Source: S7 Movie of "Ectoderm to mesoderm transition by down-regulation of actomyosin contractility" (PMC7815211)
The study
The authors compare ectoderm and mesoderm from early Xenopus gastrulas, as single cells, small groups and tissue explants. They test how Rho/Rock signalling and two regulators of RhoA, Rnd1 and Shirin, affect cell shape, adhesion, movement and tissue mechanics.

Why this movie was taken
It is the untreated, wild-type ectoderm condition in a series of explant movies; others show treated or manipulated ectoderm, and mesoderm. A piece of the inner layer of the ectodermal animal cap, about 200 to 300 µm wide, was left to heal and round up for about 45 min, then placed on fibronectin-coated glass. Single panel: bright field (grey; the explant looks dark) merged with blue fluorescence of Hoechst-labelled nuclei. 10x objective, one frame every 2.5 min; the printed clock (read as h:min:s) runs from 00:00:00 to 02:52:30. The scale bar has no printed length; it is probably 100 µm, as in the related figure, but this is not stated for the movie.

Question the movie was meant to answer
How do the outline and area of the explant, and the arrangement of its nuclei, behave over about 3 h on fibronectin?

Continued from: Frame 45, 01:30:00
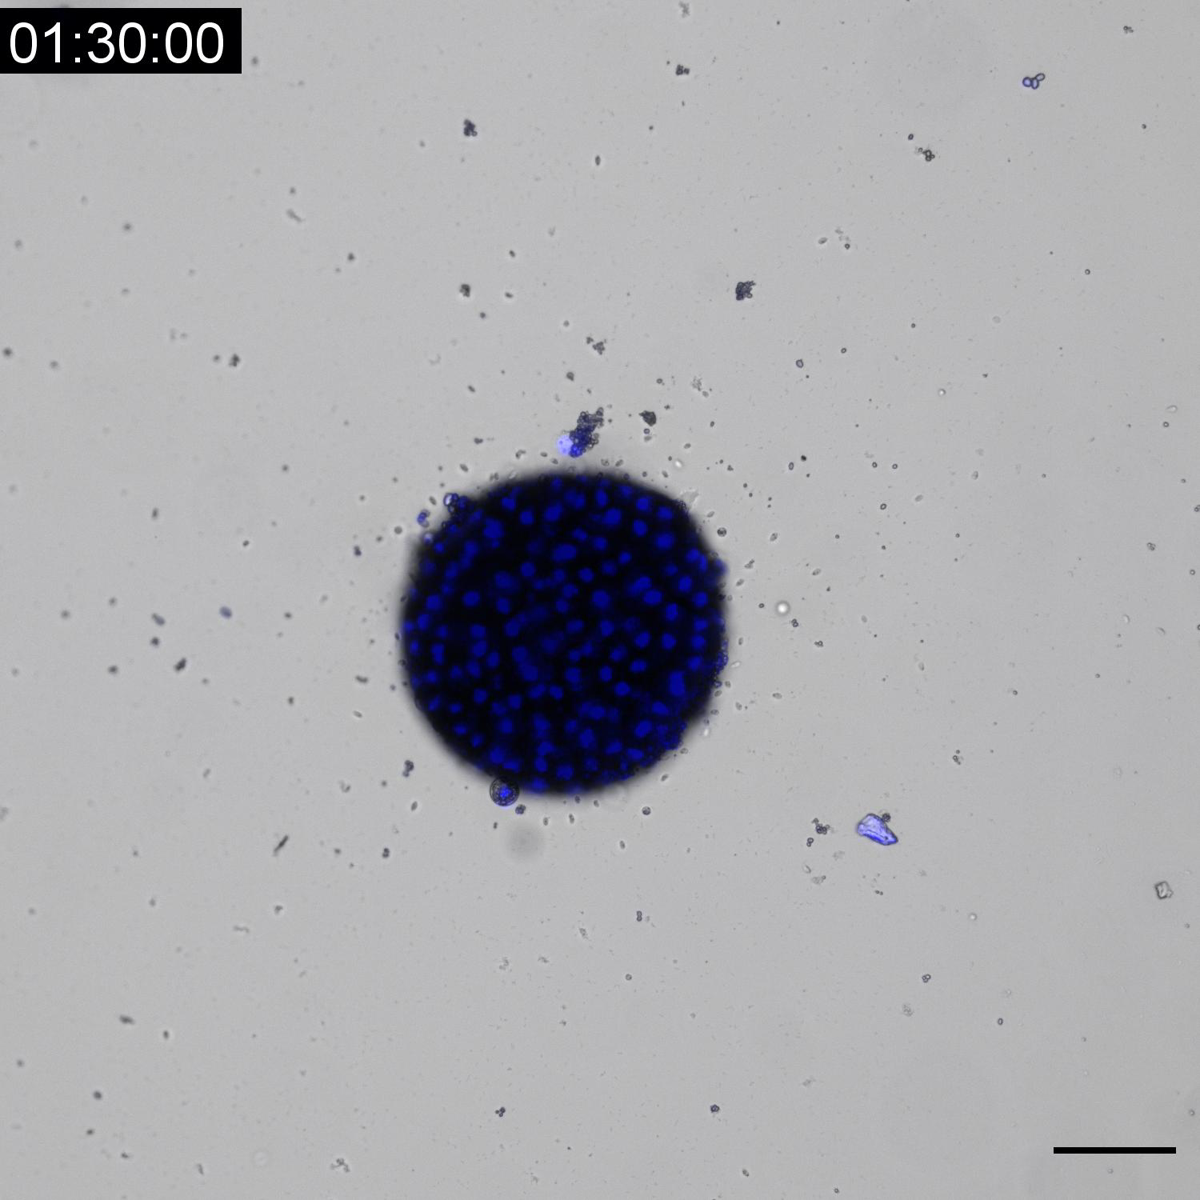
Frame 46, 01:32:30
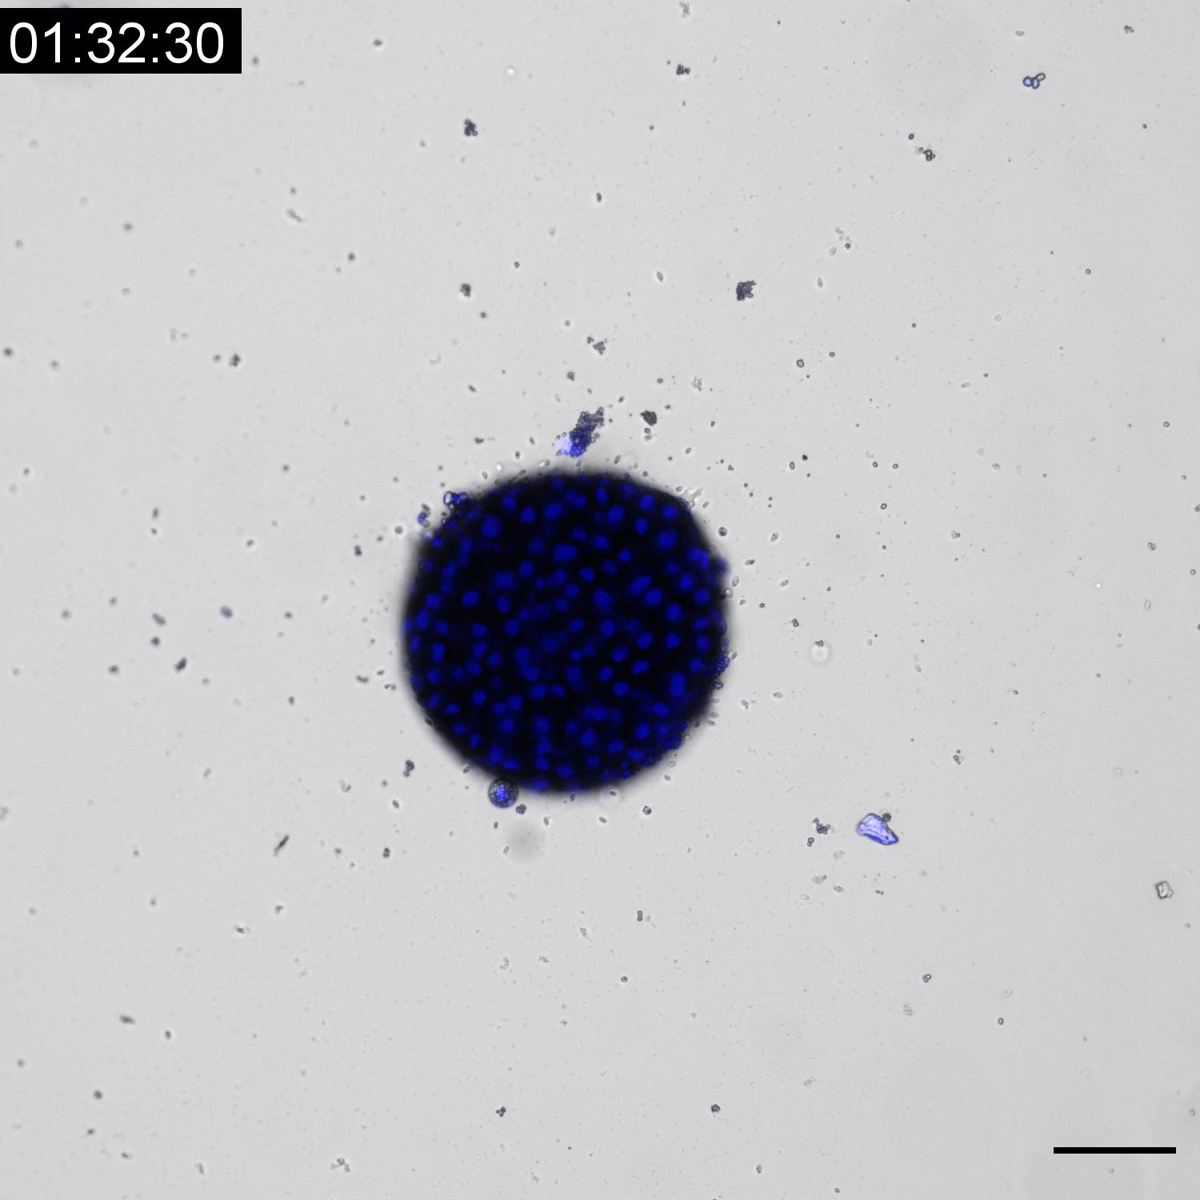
The ectoderm shows no resolvable change in size over these 2.5 min, but its one protrusive site stays active. At the shoulder farther from the sphere the translucent sheet shrinks and changes outline while clear vesicles or yolk granules crowd its base. This turnover fits a lamella that is not yet anchored firmly enough to pull the dark tissue edge outward.

Most Hoechst-labelled nuclei can be matched to the same neighbours. About three quarters of the outer ones move outward, by less than 1 µm, so the slow flow of the in-focus layer goes on. Cortical tension and cadherin adhesion still hold the visible outline near a stable shape.

The bump with diffuse Hoechst signal, at the lower end of the flatter stretch beside the shoulder, is probably the same cluster that first stood out on this flank at 00:07:30. It may be debris or a dying cell riding on the surface rather than a newly bulging cell. The flattening looks sharper now, but the brighter field thins the dark rim, so I would not call it new contraction.

The small sphere at the lower margin remains round and barely moves, still without visible spreading or integration.

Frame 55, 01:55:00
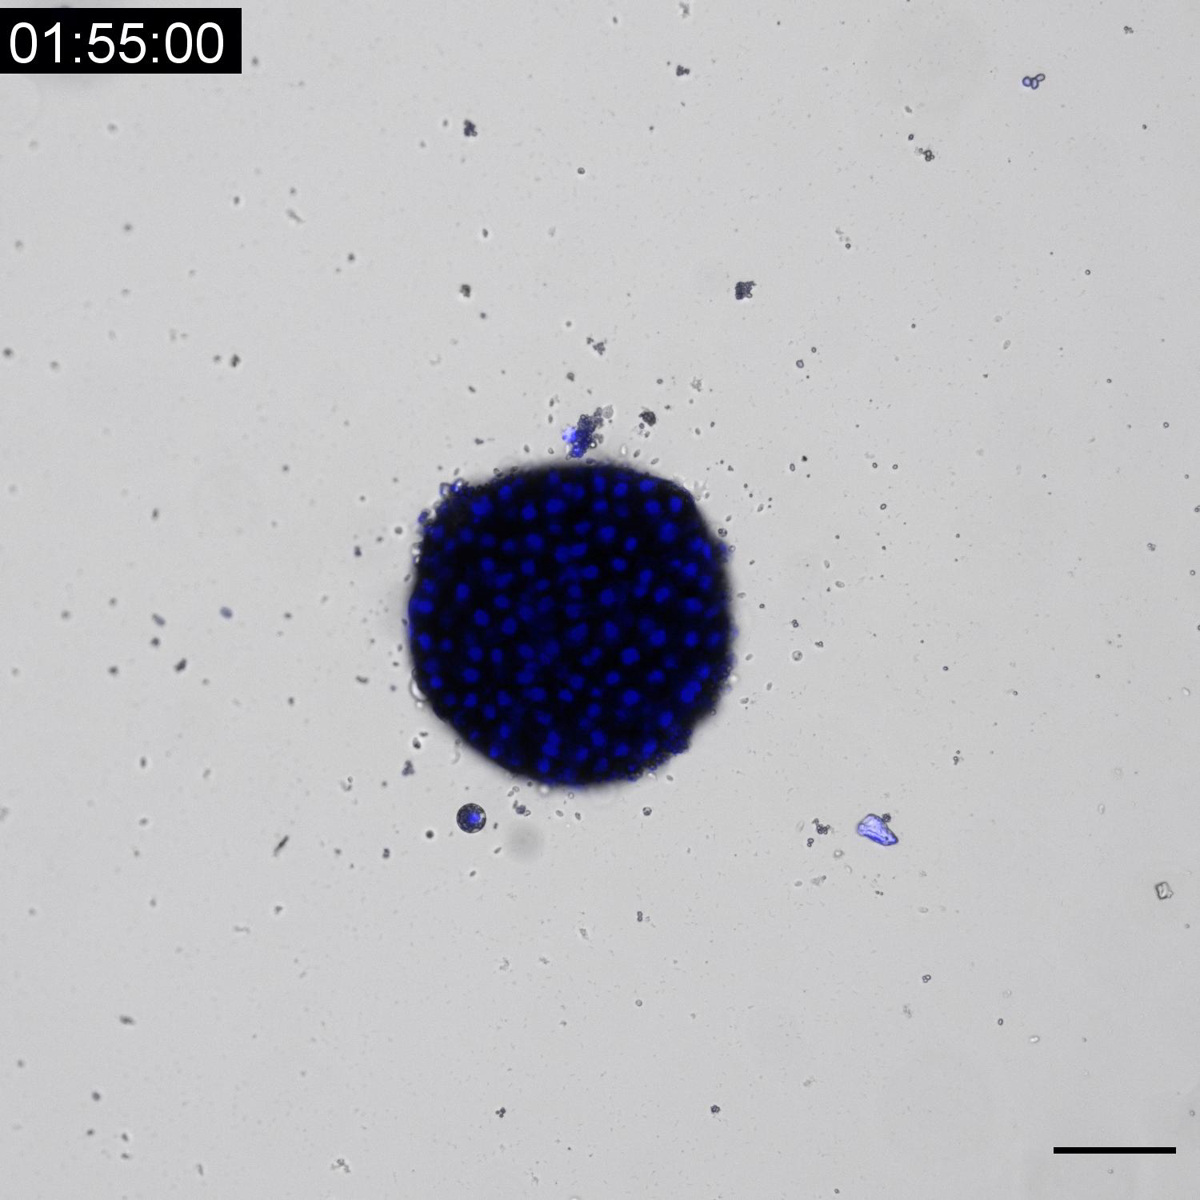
The ectoderm loses the loose sphere at its lower margin and becomes more active at its edge. This probable cell slides about 15 µm along the rim by 01:37:30 (if the bar is 100 µm), then jumps about 35 µm before 01:40:00, leaving a clear gap. It then stays nearly put, round and without visible protrusions. A jump followed by rest suggests that a weak contact gave way and the cell rolled, drifted or was knocked free, rather than crawled. Its Hoechst signal is compact, consistent with a nucleus, though viability is unknown.

At the shoulder farther from the sphere, the translucent sheet gives way at 01:40:00 to a smooth, clear lobe about 20 µm wide that fills with granules by 01:42:30 and has been drawn in by 01:47:30. This looks like a large bleb, or a surge of cytoplasm into a protrusion, and a smaller one follows at 01:50:00. Rounded profiles also appear at the opposite shoulder and the flank below it.

Nearly all outer Hoechst-labelled nuclei in focus move outward, by about 7 µm, while the outlined area rises by less than 1%. The outline shifts about 9 µm toward the active shoulder but the nuclei as a group only about 3 µm. The base therefore probably flattens and holds while the mass above leans, and the sharpening rim fits an edge settling toward the glass.

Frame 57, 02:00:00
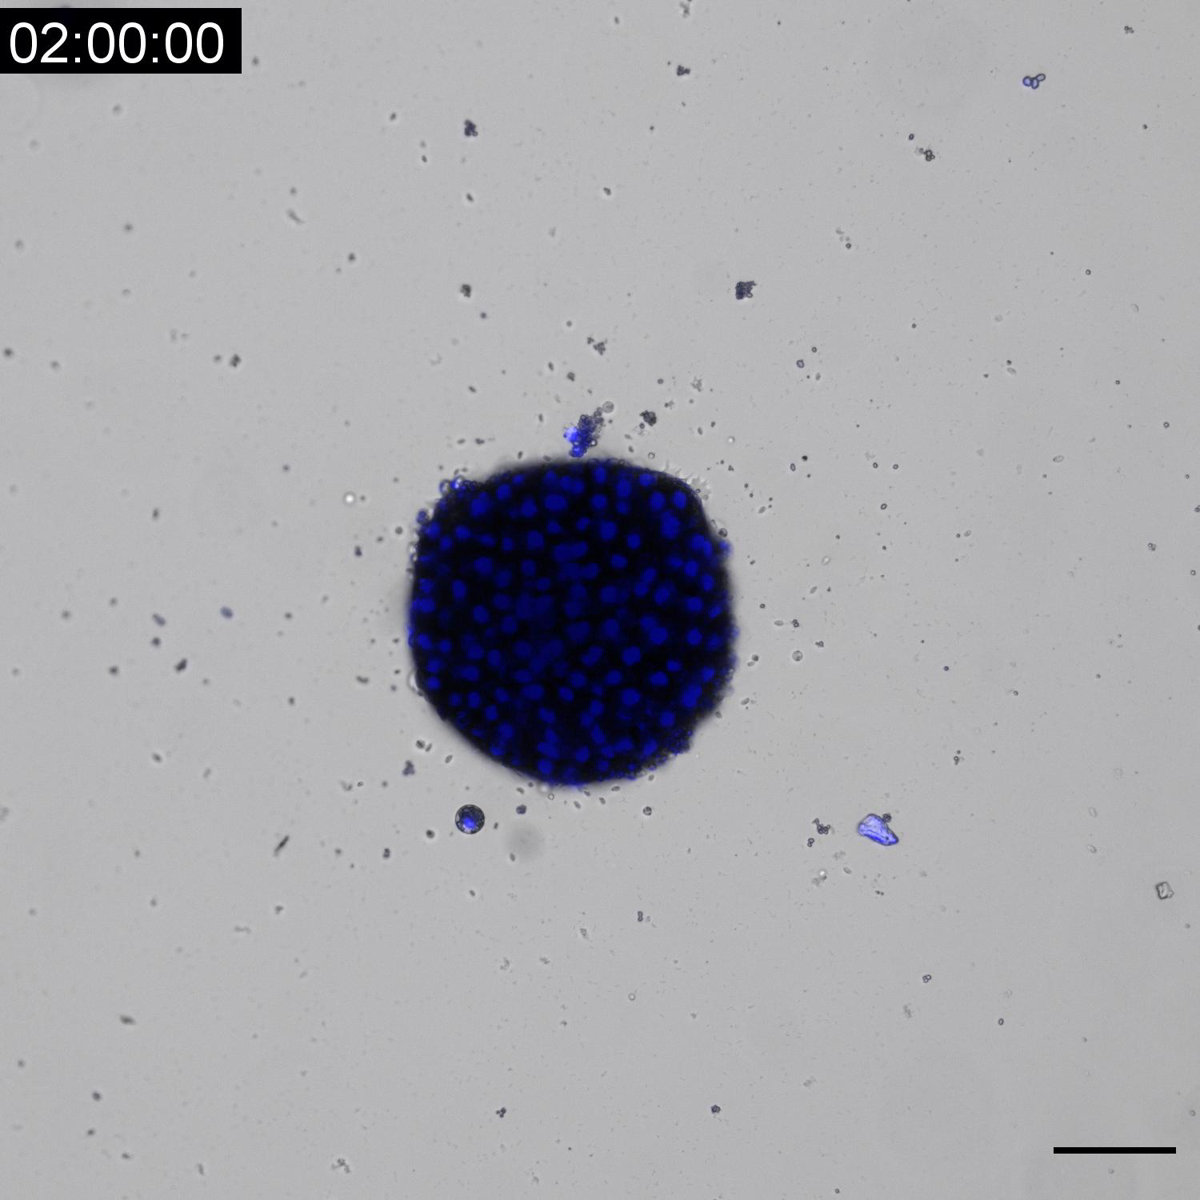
The ectoderm again pushes thin protrusions from its margin while the mass stays compact. At the shoulder farther from the detached sphere, jagged translucent sheets replace the rounded lobe by 01:57:30 and reach roughly 10 µm beyond the rim at 02:00:00 (if the bar is 100 µm). Their thin, clear form suits lamellae on the fibronectin, though membrane remnants are possible. The outlined area rises by about 1%, mostly at the upper edge, which is too little to count as spreading. Most Hoechst-labelled nuclei keep their neighbours, and about 70% of the outer ones drift outward by about 1 µm, so the slow flow in the base continues within a cohesive tissue.

The flatter stretches and upper shoulder persist, which makes a momentary focus change a less likely cause of the angular outline. Clear, rounded profiles also remain at the shoulder nearer the sphere and on the flank below it. A single bleb usually retracts within a minute or two, so these are more likely repeated blebbing or loosened surface material.

The detached sphere stays round and nearly in place, while its Hoechst signal shifts from one side toward its lower edge. It has probably rolled slightly, as a weakly attached cell would, although its nucleus could have moved inside it.

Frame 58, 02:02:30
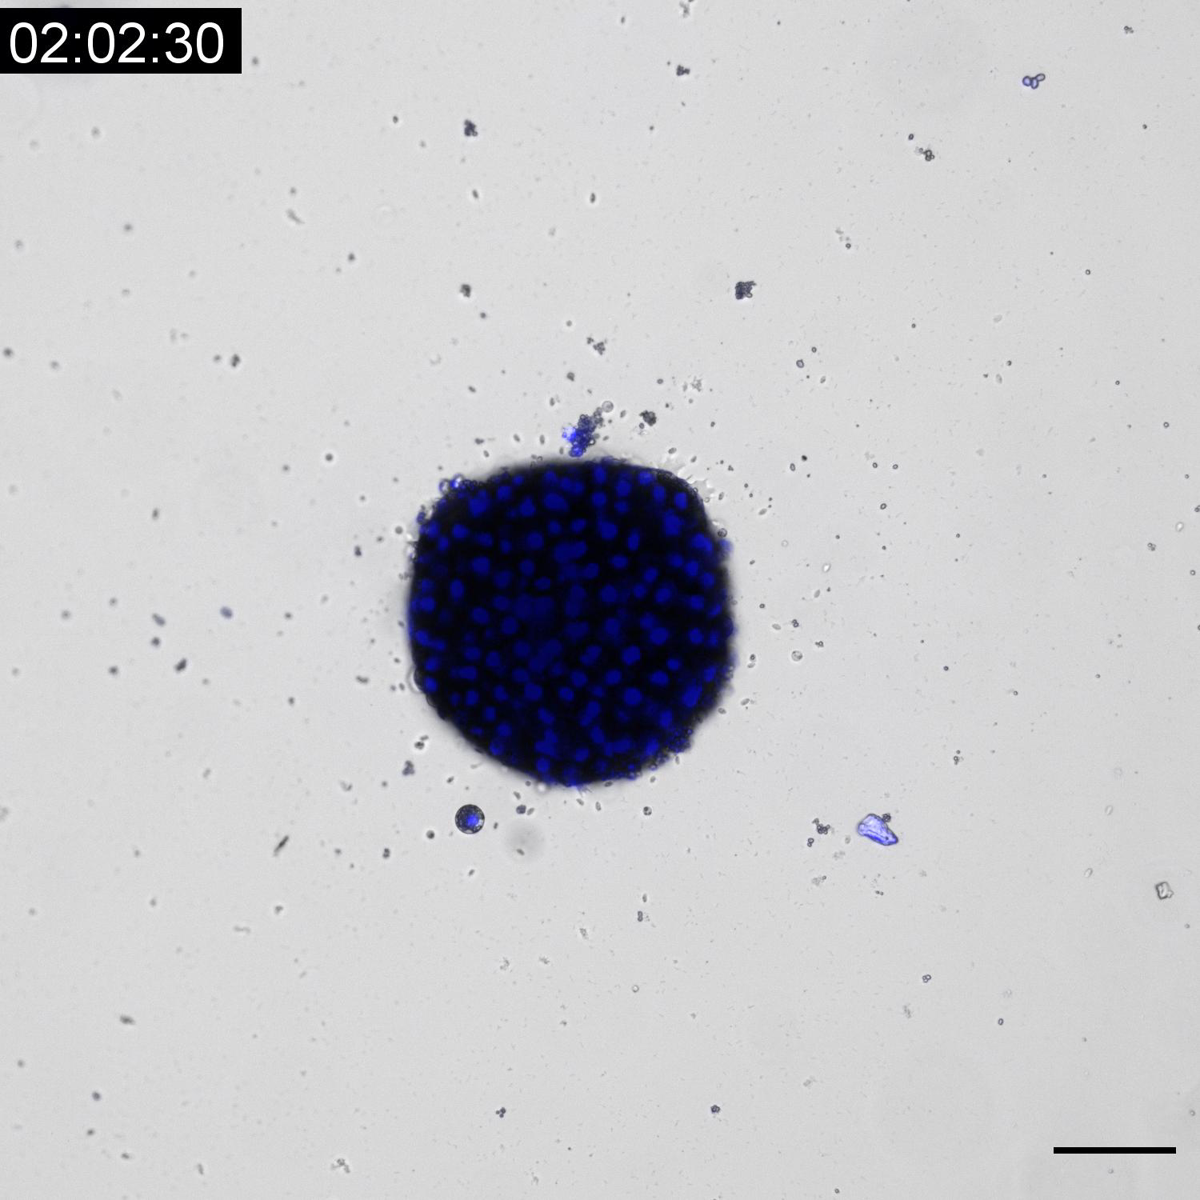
The ectoderm keeps its compact shape over these 2.5 min, with no resolvable change in area. The slight thinning of its dark rim goes with the brighter field, so I would not call it contraction. Most Hoechst-labelled nuclei keep the same neighbours and barely move, so adhesion and cortical tension probably still hold the mass together.

At the upper shoulder farther from the detached sphere, the thin, clear, pointed profiles persist and change shape, still extending roughly 10 µm beyond the rim (if the bar is 100 µm). This shoulder has carried such sheets for much of the past hour, so they are probably lamellae testing the fibronectin rather than passing membrane remnants; the tissue edge has not advanced behind them. Rounded profiles persist at the other shoulder and the flank below it, still consistent with repeated blebbing or loosened material.

The sphere stays in place while its Hoechst signal shifts from the lower edge toward the centre, so it is probably rocking or turning on a weak contact, though its nucleus could be moving inside it.

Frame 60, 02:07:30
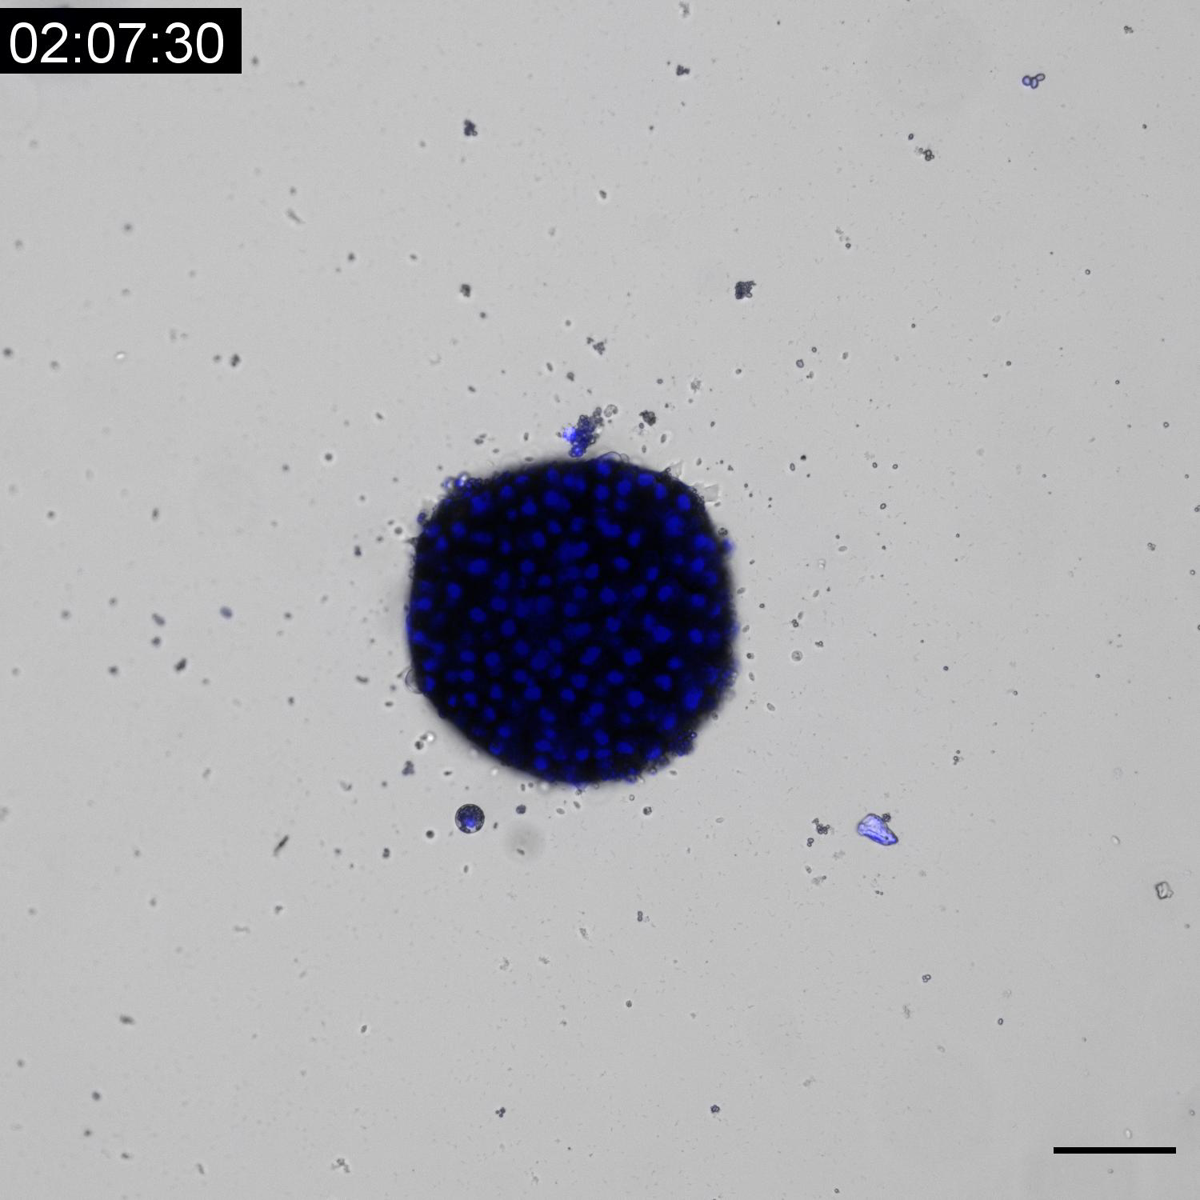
The ectoderm widens its protrusive zone at the margin, although the mass behind it stays compact. At the upper shoulder farther from the detached sphere, the fine pointed profiles become broader, translucent sheets reaching roughly 15 µm beyond the rim (if the bar is 100 µm), mostly in the last 2.5 min. This shoulder has made and withdrawn such sheets since 00:55:00, which supports actin-driven lamellae testing the fibronectin. Low, clear arcs also appear on the upper edge beside the granular cluster; these could equally be blebs or loosened membrane.

The dark tissue edge hardly advances with them, with under 1% more area, so any new contacts are not yet pulling the visible margin outward against cohesion and cortical tension. Most Hoechst-labelled nuclei keep their neighbours, and about 80% of the outer ones move outward on all sides, by 1 to 2 µm, rather than streaming toward that shoulder.

The rounded profile on the flank nearer the sphere changes shape between frames, which fits repeated blebbing better than inert debris. The sphere itself stays round and in place.

